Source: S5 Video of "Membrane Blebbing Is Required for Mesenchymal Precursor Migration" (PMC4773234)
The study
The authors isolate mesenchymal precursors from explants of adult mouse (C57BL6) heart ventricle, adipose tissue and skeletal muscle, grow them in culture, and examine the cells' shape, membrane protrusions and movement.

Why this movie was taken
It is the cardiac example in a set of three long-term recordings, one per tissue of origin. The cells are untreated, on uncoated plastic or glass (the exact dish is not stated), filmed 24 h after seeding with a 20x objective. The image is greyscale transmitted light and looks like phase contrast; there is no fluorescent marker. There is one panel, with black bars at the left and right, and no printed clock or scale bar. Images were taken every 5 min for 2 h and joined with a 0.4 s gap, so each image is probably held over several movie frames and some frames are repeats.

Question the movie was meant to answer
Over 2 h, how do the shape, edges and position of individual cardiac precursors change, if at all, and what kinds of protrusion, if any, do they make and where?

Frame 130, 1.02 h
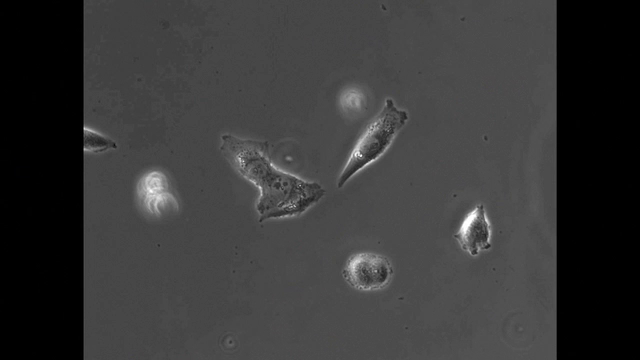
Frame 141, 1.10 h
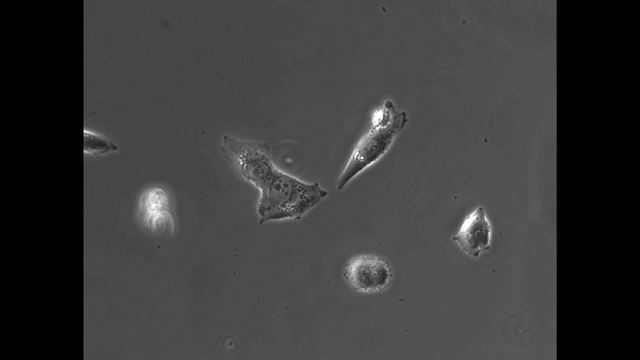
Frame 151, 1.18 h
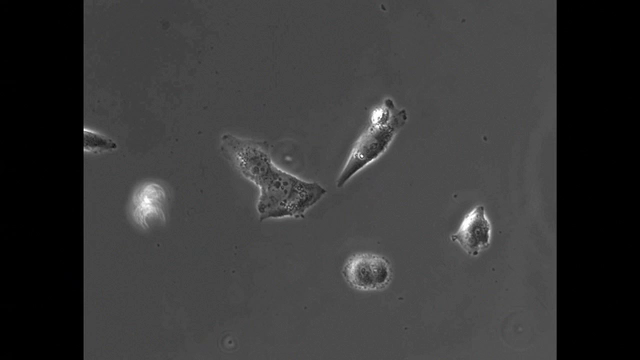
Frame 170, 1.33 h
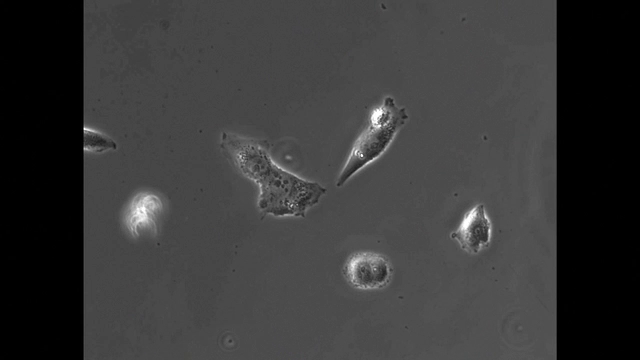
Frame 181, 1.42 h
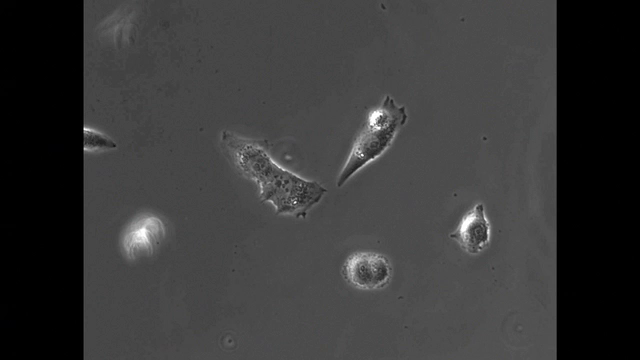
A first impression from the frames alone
Both drifting bodies make their largest jump in the step in which they arrive on a cell. In both arrivals, the last 5 min displacement looks roughly twice the preceding one on the contact sheets. The first body had been drifting mainly down the field, then shifts sideways toward the spindle cell between frames 130 and 131. The second keeps its heading but takes a longer step between frames 210 and 211. Established knowledge: flow near a surface is normally slower than above it, so passive settling would more simply predict slowing. Inference: a thin tether or out-of-focus protrusion could reel the body in. Convection, sinking from a faster layer, or chance in two uneven drift tracks could do the same.

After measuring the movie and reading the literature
Floating bodies take long last steps onto cells
In 2 of the 3 arrivals seen, a drifting body moved about twice as far as in its preceding steps in the five minutes in which it appears to land on a heart cell, but another body made a jump as large without landing and the third arrival did not show it, so what causes the long step is untested.

The tests that would show a cell pulling in a body (fast stacks, a membrane dye, inert beads, fixed cells) cannot be run on these files, and the one arrival in another movie came out against the pattern. The cause is therefore untested.

What is seen is this. Loose, out-of-focus bodies drift over the heart-derived cells, and two of them stop on a cell. The film holds 26 true images, registered on fixed marks. Body A moved 6 to 17 px per step, then 28.6 px in the step that put it on the spindle cell, turning about 57 degrees. Body C moved 41 and 41 px, then 82 px onto the broad cell's end. Both then stayed. A last step twice the preceding ones is seen in 2 of 2 arrivals here.

The title claims more, and fails in part. A had moved about 34 px as it entered the field. In that same step body B, which never lands, jumped 69 px, while the field began to shift, probably a disturbance of the dish. Large jumps need no cell.

The arrivals themselves were quiet. The stage was still and B moved 6 and 13 px, so something local is needed. Several measurements go against mere drift: A's last step lies 4.9 SD above its free steps, and outside the disturbance no free step of A or B reached twice its predecessors. A also grew fainter before landing (117 to 75) and then sharp (165), so steady sinking was not seen. Against a pull: B passed about 55 px from the broad cell's end without one, C would have to be drawn about 70 px, and no strand shows, though a thin one would be missed.

In the adipose film a body overlies one cell's edge, moves on and rests beside another. Its arrival step, 43 px, is smaller than earlier ones of 53 to 75 px, with the caveat that the film was disturbed at the largest. So the doubling stands at 2 of 3 arrivals. The other four films gave no arrival to test.

Passive uneven drift ending in settling or rolling onto the cell remains most likely, about 70%; capture at close range about 17%. Astrocytes dragging floating corpses inward is the nearest known case, and bead capture by retracting protrusions is another. The paper does not mention these bodies in the parts read. Figs 1 and 3 and S1 and S2 Figs were viewed; the remaining figures were not.

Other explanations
1. The cell, or the body, catches the other at close range and draws them together (about 17%). For: A's blurred outline lay within roughly 10 px of the spindle cell (by eye) and the step turned toward it; A and C exceed ordinary step scatter; dragging of floating corpses by processes is known (PMC3312890). Against: no strand seen in either gap, a weak negative; C would need reeling over about 70 px; B came within about 55 px of the same broad-cell end (image 7) without a pull; the S4 body moved on after overlying a cell edge.
2. Mistaken identity: another body arrived unseen, or the cell's own end changed (about 10%, mainly C, whose landing is a hazy halo). Against: like size, and the drifter is gone.
3. Stage jump, refocus or a long interval at the arrivals (about 3%). Against: registration moved about 0.5 px or less and B did not jump. It does fit image 4 to 5.
4. Chance in uneven tracks: not separable from passive drift and counted with it; p about 0.04 after the fact.

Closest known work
PMC3312890 (opened), the nearest: in time-lapse, astrocyte processes stick to free-floating dead cells and drag them toward the cell body. Same: loose bodies gathered by attached cells. Differs: process contact is described, different cells, no step-length change on arrival in the passages read. Left as new: only a doubled last step in 2 of 3 arrivals, cause untested.
PMC6032007 (opened): RBL-2H3 cells with a fish receptor send protrusions to beads and pull them in within about 10-30 s. Differs: beads, seconds sampling, labelled actin, engineered receptor.
Not opened, abstract or opening lines only: PMC10474042 and PMC10349065 (efferocytosis, the latter by marrow stromal cells); PMC5762343 and PMC4891134 (microtentacles of floating tumour cells); PMC7983807 (secondary flow moving cells in a dish).

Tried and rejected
Stage drift as the cause of the arrival steps: rejected. Field-wide flow surge at the arrivals: rejected by B's ordinary steps. Field-wide disturbance at image 4 to 5: supported, A and B jump together. Length bias alone for A: predicts 12.8 px, not 28.6. Steady sinking of A before landing: not supported, contrast fell from 117 to 75. Visible strand: none at stretched contrast, but no strand at the same defocus was available to show the method would find one; bridges between in-focus cells are visible in S3 and S6. Lower-left and late top bodies: the script stopped before giving numbers, so they are not in the counts. The first registration script failed on a library argument. No scale bar, so lengths are in pixels. Not run: beads, fixed cells, stacks, faster sampling.

